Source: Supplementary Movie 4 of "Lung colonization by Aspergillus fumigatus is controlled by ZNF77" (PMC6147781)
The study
The authors use CRISPR/Cas9 to put the human variant rs35699176, a premature stop codon before the DNA-binding region of the transcription factor ZNF77, into 16HBE human bronchial epithelial cells. They test whether it affects how the cells interact with the fungus Aspergillus fumigatus.

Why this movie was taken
It shows the edited cells (16HBE rs35699176) co-cultured with A. fumigatus strain CEA10, at about one spore per ten cells (0.1 MOI). A companion movie shows unedited 16HBE cells with the same fungus. Cells were serum-starved for 48 h before spores were added. Single panel, transmitted-light brightfield on a confocal microscope (40x dry objective, 37 °C, 5% CO2); grey levels are not a fluorescent marker. Methods give one image every 30 min for 11 h; the printed clock runs from 02:00:00 to 11:00:00, apparently h:min:s after infection. Scale bar 10 µm. White asterisks are present in the last frame; their meaning in this movie is not stated.

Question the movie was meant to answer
Do the spores change or grow in the presence of the edited cells, and if so, when and where?

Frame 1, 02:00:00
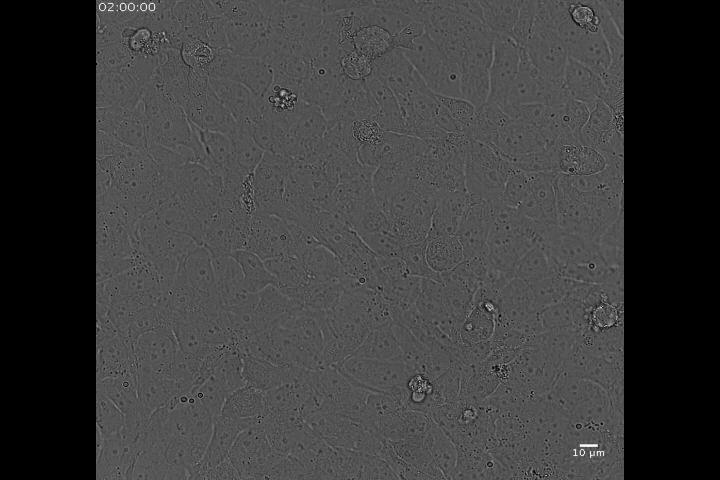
The system is a near-continuous sheet of human bronchial epithelial cells facing an inhaled mould. In the airway, such cells form a barrier through their junctions, sense fungal wall sugars, and can bind or engulf spores. A. fumigatus arrives as dormant conidia 2–3 µm across. With water, nutrients and 37 °C, conidia typically swell over several hours, shed their hydrophobic coat and then push out a germ tube that grows into a hypha. These edited cells carry a ZNF77 truncated before its zinc fingers, so it probably cannot regulate its target genes. The experiment probes whether fungal development proceeds on this altered surface; judging the variant's effect needs the companion movie.

At two hours the fungus still looks ungerminated. Small, sharply outlined round bodies about 3 µm wide, singly and in a short row of three near the lower left, are probably conidia, and none bears a germ tube. Brightfield cannot show whether they lie on or inside cells, and the finer dark grains are more likely epithelial vesicles or lipid droplets. The epithelial cells are mostly flat and spread, meeting at faint borders. A few have blebbed into refractile clusters and are probably dying or detaching; with the spores only recently added, starvation or handling could explain this as readily as the fungus. Two smooth, granular round cells pressed together near the top are different: they may instead be in or just out of division.

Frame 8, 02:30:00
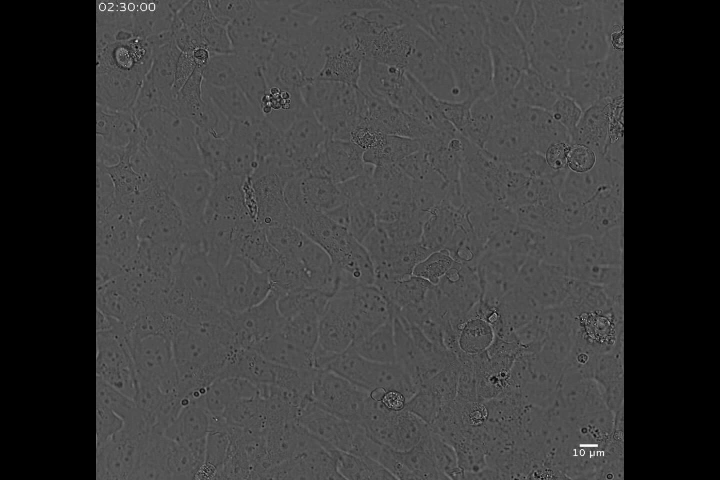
The fungus remains in its early, ungerminated phase, while the epithelial cells remodel actively. The likely conidia are still about 3 µm wide, with no germ tube or clear swelling. The row of three stays together on the sheet, but several single ones have shifted or left view, so they are probably loosely attached or carried by moving cells.

The rounded pair near the top has flattened into granular, spread cells, so both were alive and were probably daughters re-adhering after division. A granular ovoid cell toward the right edge is replaced by two touching round cells, which fits division. Another cell has rounded up with a textured band across it, possibly a metaphase plate, so some cells may still be cycling after starvation.

Not far from it, a round cell has become irregular and put out large blebs. Cortical contraction during death or cytokinesis could do this, and no conidium is clearly tied to it.

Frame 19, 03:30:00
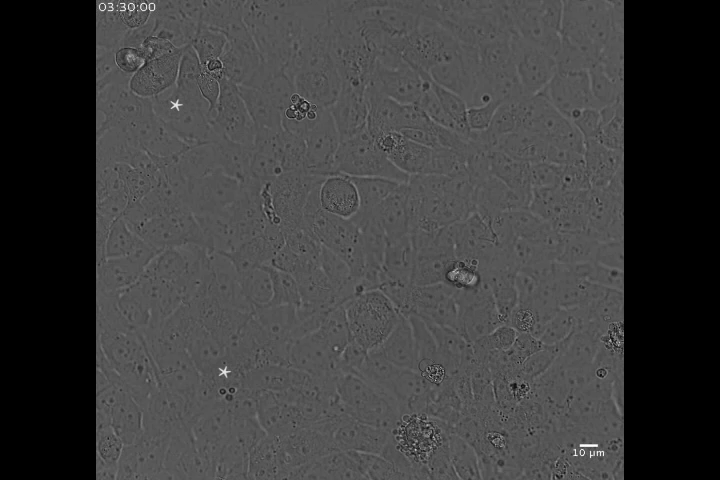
The fungus shows no germ tube, but some conidia are beginning to swell, while the epithelium keeps turning over by both division and death. The isolated spore toward the right widens from about 3.3 to 4.1 µm and one near the lower edge from about 3.3 to 3.7 µm, which fits the isotropic growth that follows the breaking of dormancy, although slight defocus can add to it. The three likely conidia fold from a row into a tight triangle and two of them stay near 3.2 µm. They move relative to their neighbours as a group, so they are probably stuck together. Some spore shifts may be field drift, which is shared by many structures here. Small round bodies now abut a refractile elongated body; they may be spores or fragments of a dying cell.

The paired round cells flatten side by side by 03:00, supporting division. The suspected metaphase cell gives way to smaller adjoining cells, plausibly its daughters, and another cell has rounded to about 20 µm, probably entering mitosis. The blebbing cell instead contracts into a compact, highly refractile body, favouring death over cytokinesis. A new blebbed mass lower in the sheet may be a dying cell or settled remains. Neither is clearly linked to spores.

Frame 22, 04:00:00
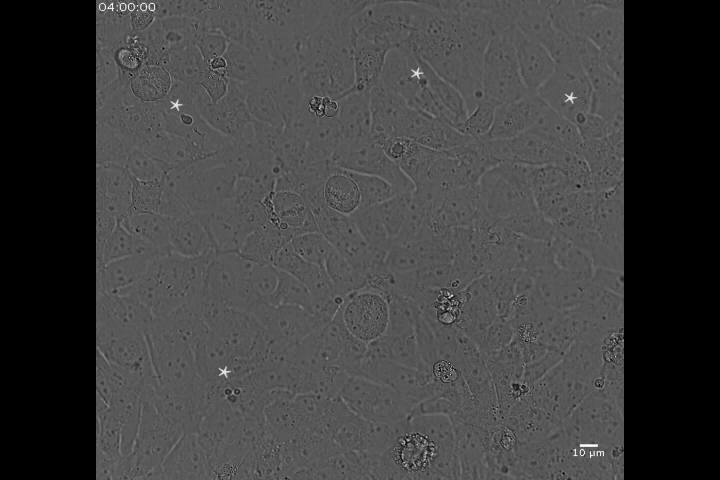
Conidia are swelling and some are losing their round shape, while the epithelium is still dividing. The spore at the right-hand asterisk is now an oval about 6 by 4 µm, up from about 3.3 µm at the start, so it has taken up water and may be choosing a growth site. A pear-shaped body about 6–7 µm long comes into focus near the upper-left asterisk, where only a blur was visible before; its pointed end fits a spore about to germinate, though debris is possible. The triplet stays clustered, two of its members still near 3.3 µm, so the spores are out of step.

The cell that rounded to about 20 µm now has a textured band across it, supporting metaphase. Below it, a broad granular cell has become a smooth circle about 24 µm wide, as expected when mitotic cells pull in their adhesions and stiffen their cortex. Two more cells have rounded, one beside the dark granular strand and one at the upper left, both with faint bands, so division clearly persists after starvation.

Death proceeds in parallel. The compact refractile body has broken into a cluster of vesicles and shifted about 16 µm, which fits an apoptotic cell fragmenting and losing its grip. Some small spheres beside such bodies may therefore be blebs rather than conidia.

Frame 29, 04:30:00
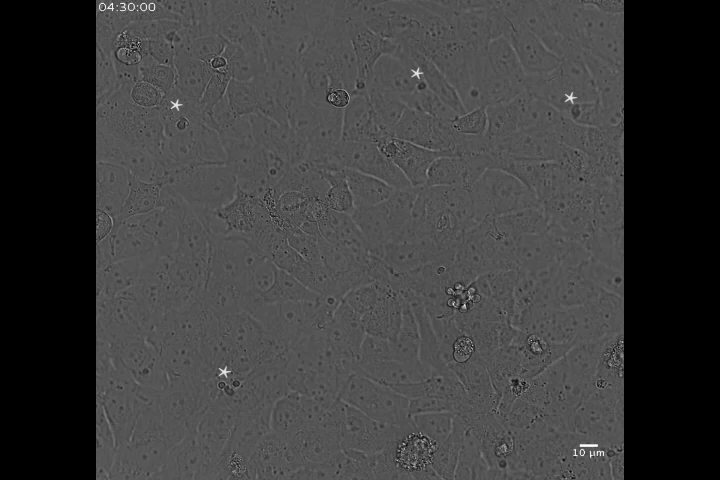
The first germ tubes probably begin to emerge in this interval, while several epithelial cells complete mitosis. The spore at the right-hand asterisk is now a teardrop about 8 µm long and 4 µm wide, and one member of the triplet has stretched to about 7 µm. The round body near the upper-left asterisk, nearly 5 µm across, carries a small pale projection on one side. In other work a teardrop outline is scored as an emerging germ tube (PMC10449517): wall growth has switched from all round to one site. Other spores, including an isolated one lying between the triplet and the vesicle clusters, remain round and small, so germination is asynchronous.

The clearest division is the large round cell at the upper left, replaced by two smaller cells pressed together, as expected after cytokinesis. The cell with the likely metaphase plate gives way to smaller granular cells nearby, probably its daughters. The 24 µm round cell has flattened into faint granular cells, so it probably divided and re-adhered too, although separate daughters are hard to resolve. The cell beside the granular strand keeps its faint band, so it may be slower or not mitotic.

Dying cells continue to change: one vesicle cluster has opened into a rosette of rounded blebs, and the body below it carries a large smooth bleb, consistent with membrane detaching from cortex.

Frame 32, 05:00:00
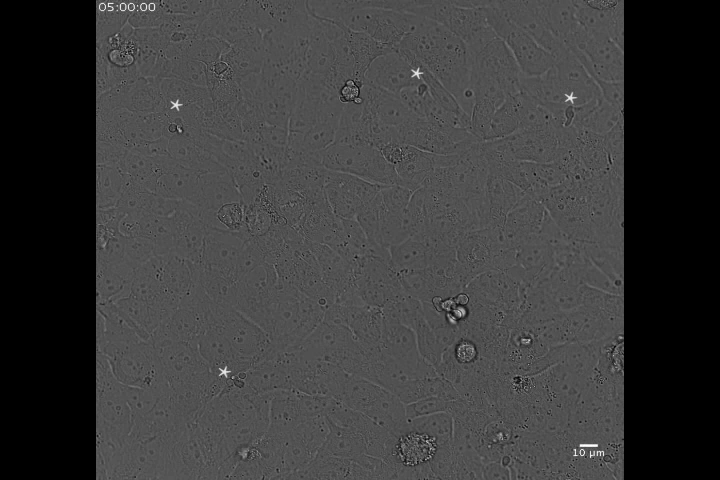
Germ tubes now stand out at several spores, confirming that the fungus has switched to polarised growth. Beside the right-hand asterisk, the spore and its tapering tube reach about 11 µm, up from 8 µm, so extension rather than tilting is the better reading. The upper-middle spore has drawn out to about 7 µm, and a spore near the lower edge is oval, about 6 µm long. The upper-left spore carries a bright, out-of-focus extension, so its tube probably rises away from the sheet. A similar bright point appears among the tightened triplet. At least one isolated conidium stays round, so germination is still asynchronous. The germlings overlie the sheet, but uptake cannot be judged.

The upper-left pair has flattened into the sheet, supporting the reading of daughters re-adhering. The dying cell's rosette is now fewer, larger vesicles, partly out of focus, probably lifting off, and the body below it has lost its smooth bleb. Neither is visibly tied to a germ tube.

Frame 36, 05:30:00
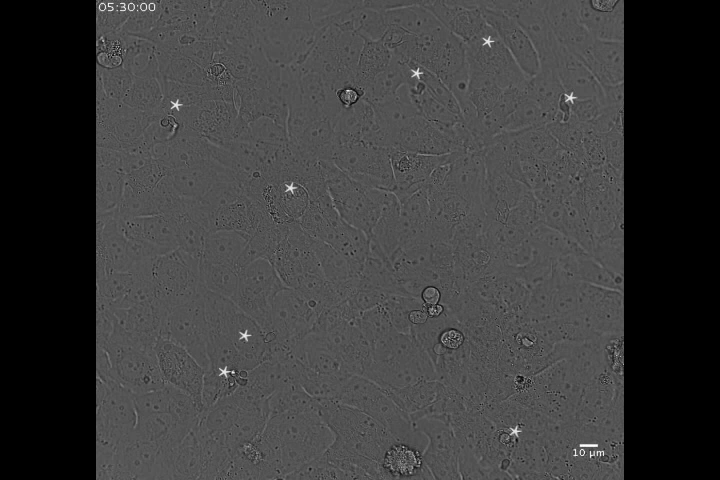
The germination already under way advances: the spore at the right-hand asterisk lengthens from about 11 to 15 µm, with narrow extensions at both ends of its swollen body. New wall is probably being added at the tips. The upper-left spore's tube is now a hook roughly 18 µm long, partly above the focal plane, and the upper-middle spore has bent, with a short side extension. The triplet's bodies are about 4–5 µm wide, and two bright points beside them fit tubes rising toward the objective. An isolated conidium nearby has swollen to about 4 µm but is still round.

Four asterisks are new. One lies near an oval outline about 6 µm long, possibly a swollen spore. Another lies beside a round body about 7 µm wide that looks like cell remains, but just below it a pear-shaped spore about 7 µm long is starting to polarise. The other two mark places without an obvious germling: one sits on a smooth, round profile flanked by granules, one on the sheet near the top.

The dying cell's vesicles have become two smooth spheres about 9 µm wide around a refractile core, consistent with continued fragmentation. The large granular cell near the lower edge now has a lobed margin, probably blebbing. No germ tube touches either one.

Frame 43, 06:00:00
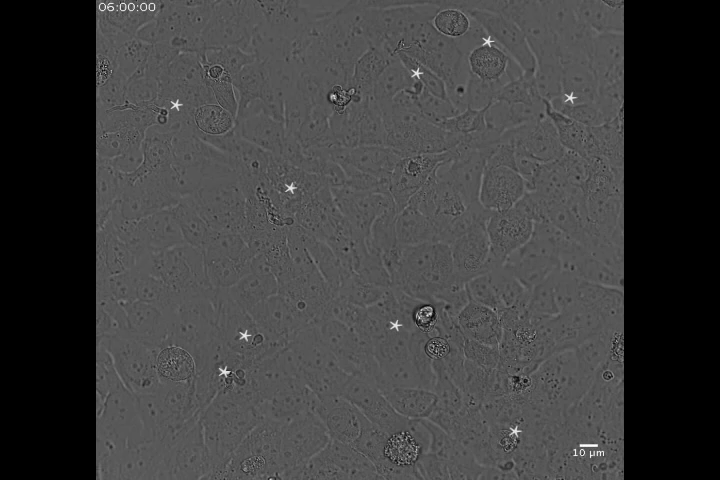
A burst of epithelial mitosis dominates this interval, while the germlings keep extending. Four cells that were spread or indistinct now stand out as rounded profiles about 20 µm wide: two near the upper margin, one at the upper left and one at the lower left, where the elongated granular cell stood. At least one upper cell, and a broader cell right of the dying bodies, carries a central band like a metaphase plate. Rounding and chromosome alignment fit within 30 minutes, so starvation has not stopped cycling; release from it might even partly synchronise entry.

The right-hand germling has lengthened to about 23 µm, although one end runs along a granular cell's edge, so uptake cannot be judged. The upper-left spore now leads into a ragged line about 30 µm long, probably its germ tube settling into focus, with cell membrane perhaps drawn along it. The upper-middle spore's side extension is longer, and the pear-shaped spore near the lower-right asterisk has curved into a short tube. The oval body at the lower left is now rounder with a small bump, possibly emerging polarity. The triplet's bodies are joined by short curved extensions.

The dying cell's two smooth spheres have given way to a compact refractile body, consistent with rupture or detachment.

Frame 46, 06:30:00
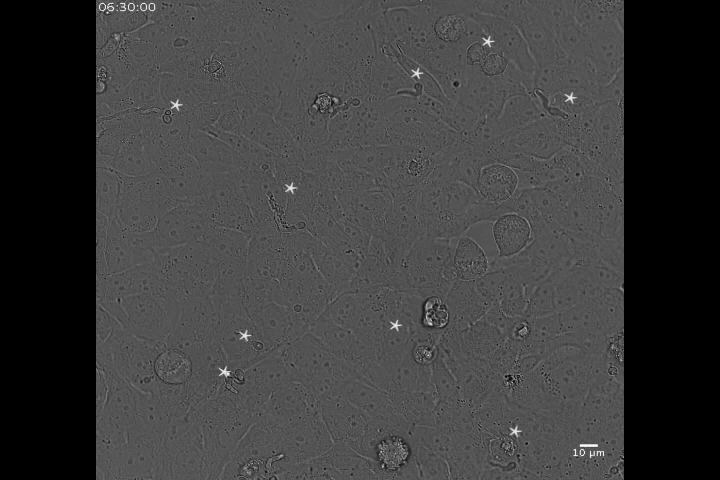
Fungal outgrowth becomes widespread in this interval: most visible germlings now carry distinct, smooth-walled tubes. The right-hand germling is a sinuous filament about 25 µm long and stands clear of the cell edge. The upper-middle spore has a side tube, giving about 17 µm overall. The upper-left spore's filament now runs about 40 µm to the edge of the field. The triplet puts out short forked projections lying flat in focus, and the germling below the lower-right asterisk is a longer curved tube beside a granular cell. Another filament appears near the lower margin, grown or newly in focus. One isolated spore remains round, so germination is still asynchronous, and it occurs on or beside living cells; uptake still cannot be judged.

Epithelial mitosis continues. One rounded upper cell is now two touching daughters, the lower-left round cell shows a band resembling a metaphase plate, and three cells at the right have rounded up. Two of these retract from each other, opening a gap that might briefly weaken the barrier. No germ tube touches it.

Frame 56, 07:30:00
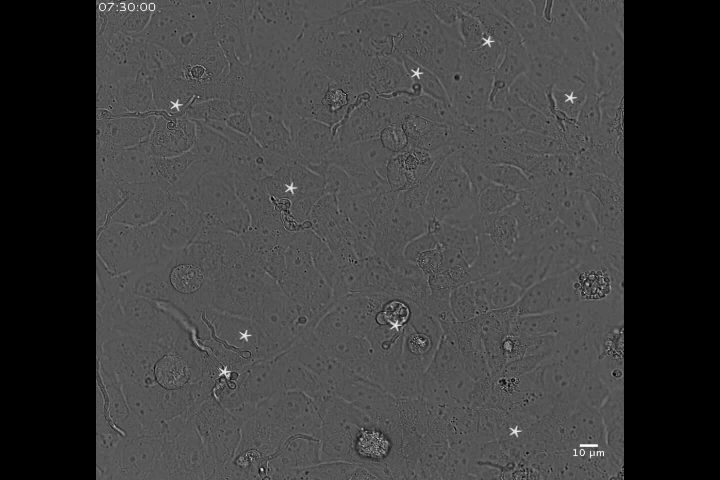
The fungus moves from scattered germination to rapid filamentous growth. The spore just above the triplet extends a tube of about 25 µm by 07:00 and 36 µm now, a pace that probably needs sustained vesicle delivery to its tip. The triplet sends out several tubes, one over 40 µm long and blurring away from the focal plane, so growth is partly vertical. The upper-left germling is now a smooth-walled filament, and a thick hypha enters from the left edge and gains over 20 µm in half an hour. Beside the upper dying body, what looked like a bleb chain is a germ tube about 30 µm long. A short germling now abuts the central dying cell, which was failing before this contact.

The three rounded cells at the right all divide by 07:00. One is caught as a dumb-bell with a chromatin bar in each half, late anaphase or telophase, and the two that had retracted are daughter pairs. All then flatten and largely close the gap, so that opening was mitotic rather than fungal damage. A new round cell below the upper-middle germling shows a metaphase-like band. The lower-left round cell stays rounded without a clear band, perhaps delayed. A newly visible blebbed body at the right may be dying or have drifted in.

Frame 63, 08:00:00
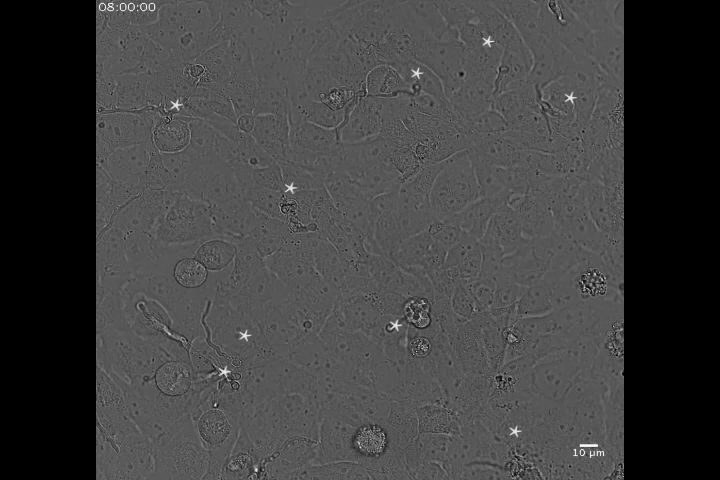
Epithelial cells keep entering and completing mitosis beside an advancing fungus. At least three granular, spread cells have rounded to about 18–20 µm: one under the upper-left germling, one against the upper-middle hypha and one below the lower-left germling cluster. The long-rounded cell at mid-left now touches a second round cell; the first has not shrunk, so a rounding neighbour is likelier than a daughter. The central cell that carried a metaphase-like band has disappeared into spread granular cells, fitting division and re-adhesion. Germ tube contact therefore does not visibly prevent rounding here.

The upper-middle germ tube lengthens from about 22 to 30 µm and now meets or crosses its neighbour; fusion cannot be judged. The right-hand germling is now X-shaped, suggesting a branch or second tube. A lower-left hypha has an oval outline around its end, possibly epithelial membrane wrapping it, or just a cell edge.

The central dying body and the germling beside it have each shifted by about 11 µm in different directions, so neither is firmly anchored; whether they still touch cannot be seen.

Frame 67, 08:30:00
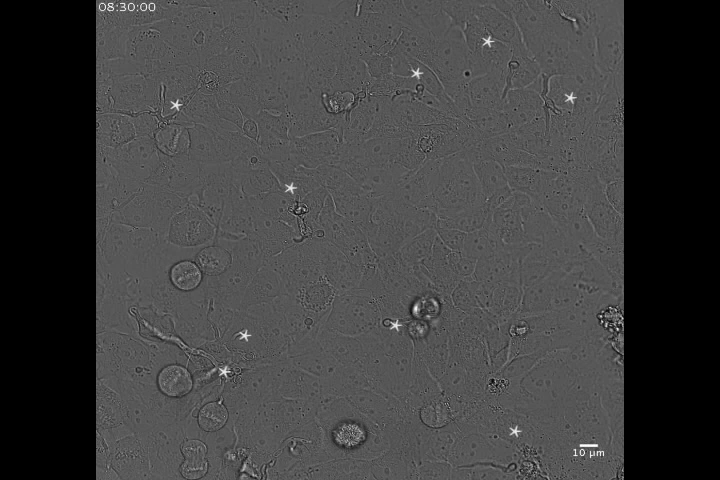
Epithelial mitosis advances through several stages while the fungus keeps extending beside the dividing cells. The round cell below the upper-left germling now shows a metaphase-like band, as do the one below the lower-left germlings and a newly rounded cell below the central dying bodies. Band-like textures in both touching mid-left cells support neighbouring mitoses rather than daughters. At the lower-left margin, a granular cell has become an hourglass about 22 µm long with a chromatin bar in each half, a second clear case of late mitosis, with an actomyosin ring probably cinching its middle. The cell against the upper-middle hypha is no longer round, but I cannot resolve daughters.

The upper-left germling carries a new upright projection about 15 µm long, probably a branch. The filament at the lower right lengthens from about 26 to 32 µm, a slow but well-resolved case of tip growth. The outline around the lower-left hypha now widens into a web along it, possibly draped membrane; uptake remains unproven.

The two central dying bodies now touch, showing how loosely they are held.

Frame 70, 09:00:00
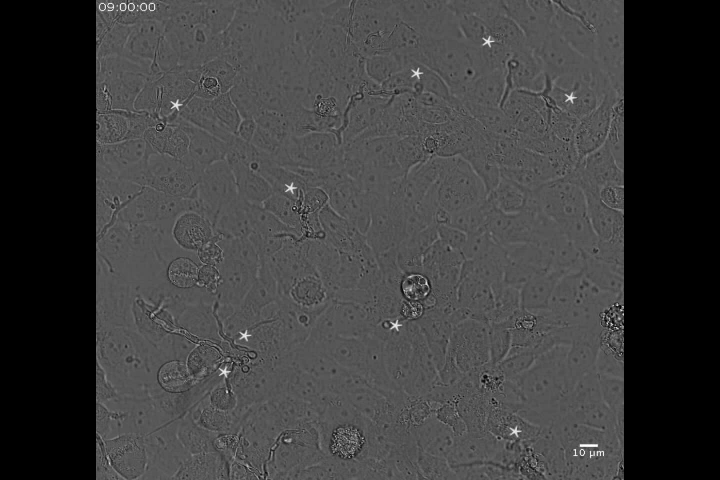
The epithelium completes several divisions over this interval, even where hyphae touch the cells. The banded cell below the upper-left germling is now two adjoining smaller cells. The one below the central dying bodies has become a spread granular pair, and the one below the lower-left germlings two stacked discs. A hyphal tip meets the upper disc, so contact did not visibly block cytokinesis. At mid-left, one round cell gives way to two blebbed bodies about 12 µm wide, probably daughters with blebbing cortex, though death remains possible. Its long-rounded neighbour keeps a band without dividing, which suggests delayed anaphase; the lower-left cell that rounded at 06:00 also still shows one. Two more cells round up, one against the lower-left hyphae.

The fungus now grows by branching as well as lengthening. The tube of the spore above the triplet has stalled at about 40 µm, its length at 08:00, while a side branch has appeared and reaches about 20 µm, so growth has probably been redirected to a new tip. The germling at the foot of the dark granular strand puts out a tube about 25 µm long. A branched filament near the left edge is clearer, partly through focus. A spore below the central granular cell remains round, so germination is still asynchronous.

The larger central dying body is now a smooth, vesicle-filled sphere, while the spore beside it stays put.

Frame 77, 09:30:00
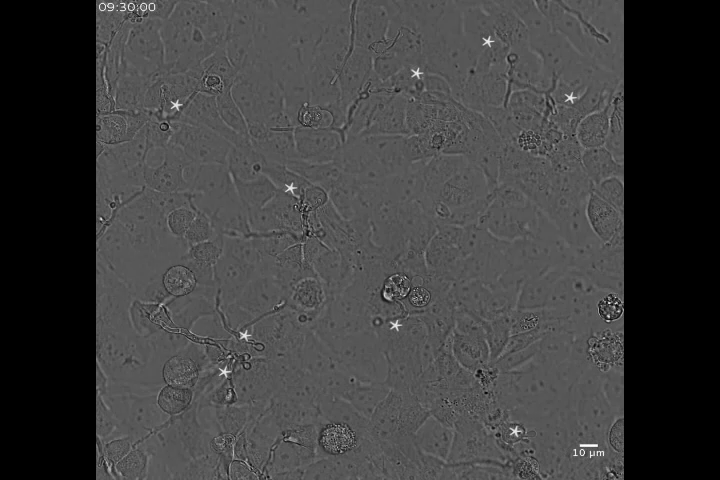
Hyphal tips now advance quickly and begin to cross the epithelial sheet. The germling at the foot of the dark granular strand extends its leftward hypha from about 25 to about 50 µm, and it sends new tubes toward the granular cell below. The upper-middle germling's side branch gains nearly 20 µm. A filament entering from the top, at most a faint line before, now runs about 50 µm into the field, so part of it probably came into focus. The central spore carries a curved tube ending at the vesicle-filled dying body, perhaps exposed as that body shifted.

Division continues alongside. The upper mid-left round cell has become two adjoining discs, and the large lower-left corner cell has become a pair. The blebbed mid-left bodies have smoothed into granular, spread material, favouring re-adhering daughters over death. Their long-rounded neighbour stays round without a clear band.

Beside the right-hand germling, granular cytoplasm gives way to a vesicle cluster about 12 µm wide, possibly a newly dying cell. Fungal damage is possible, but deaths away from hyphae leave causation open. Where a lower-left hyphal tip met a daughter cell, a bright teardrop now ends the hypha; it is more likely the tip rising out of focus over the flattening cell than an injured cell.

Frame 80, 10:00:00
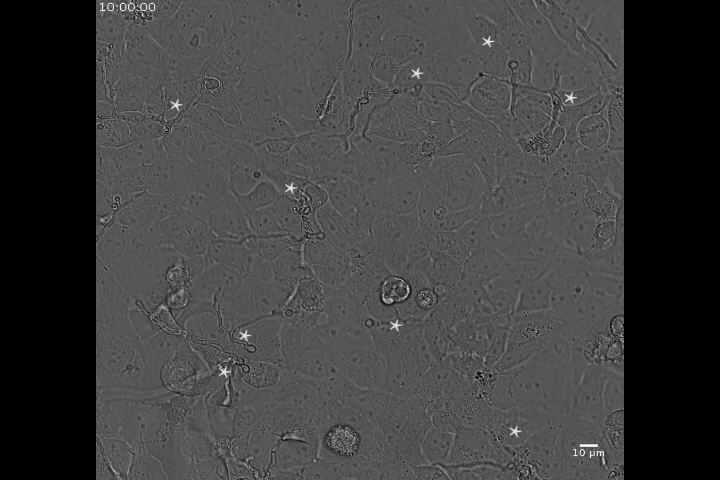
Hyphae extend further over the epithelium while cells beside and under them keep rounding and dividing. The long-delayed mid-left cell has become two blebbed bodies about 12 µm wide. Its neighbour earlier gave a similar pair that re-spread, so late division is likelier than death. The discs above have flattened, the lower of the two stacked round cells has spread, and a right-hand cell beside the X-shaped germling now shows a metaphase-like band. A cell newly rounded beneath this germling's leftward arm shows that nearby hyphae still do not block mitotic rounding.

The side branch of the germling above the triplet has gained roughly 16 µm and reaches the granular cell's edge; uptake cannot be told. The filament from the top gains about 22 µm, and its tip now overlies the upper dying body, which has drifted away from the upper-middle germling it first lay beside.

Beside the right-hand germling, the vesicle cluster has coarsened to fewer, larger vesicles at a hyphal end, consistent with a dying cell, though not with cause. Two smooth cells at the right have become irregular and granular, through division or damage. The bright end of the lower-left hypha is now a continuous bright tube, as expected for a tip growing above the focal plane.

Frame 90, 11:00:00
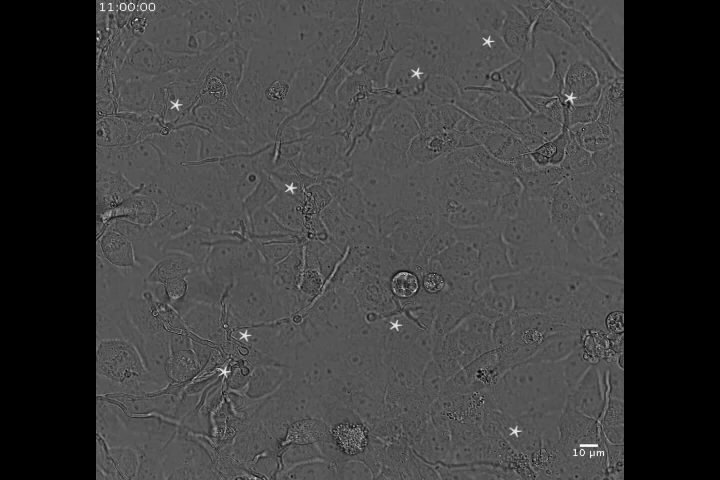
The fungus now shows sustained hyphal extension and branching across an epithelium that is still dividing. The leftward upper-middle hypha gains about 40 µm, roughly 20 µm per half hour, and the filament from the top crosses it. From the triplet, a hypha about 80 µm long is in focus by 10:30 and reaches the left edge of the field. The central spore's tube forks, starting a mycelial pattern.

The branch of the germling above the triplet reaches past the granular cell, ending about 30 µm farther on. The cell keeps its outline, favouring passage over or beside it, though brightfield cannot exclude invasion. At least two spores, one lying along this branch, are still round, so not every conidium has germinated. Folds fan out around the lower germlings, either membrane under tension or fine branches.

The upper dying body has moved away from the filament tip, so it was only loosely attached. Beside the right-hand germling, the vesicles have condensed into a refractile body at a hyphal end.

The blebbed mid-left pair smooths and broadens, supporting late division. Several cells newly round up, while the one beside the X-shaped germling keeps its band, perhaps delayed. Widespread killing is not evident by 11 hours; judging the variant's effect still needs the companion movie.

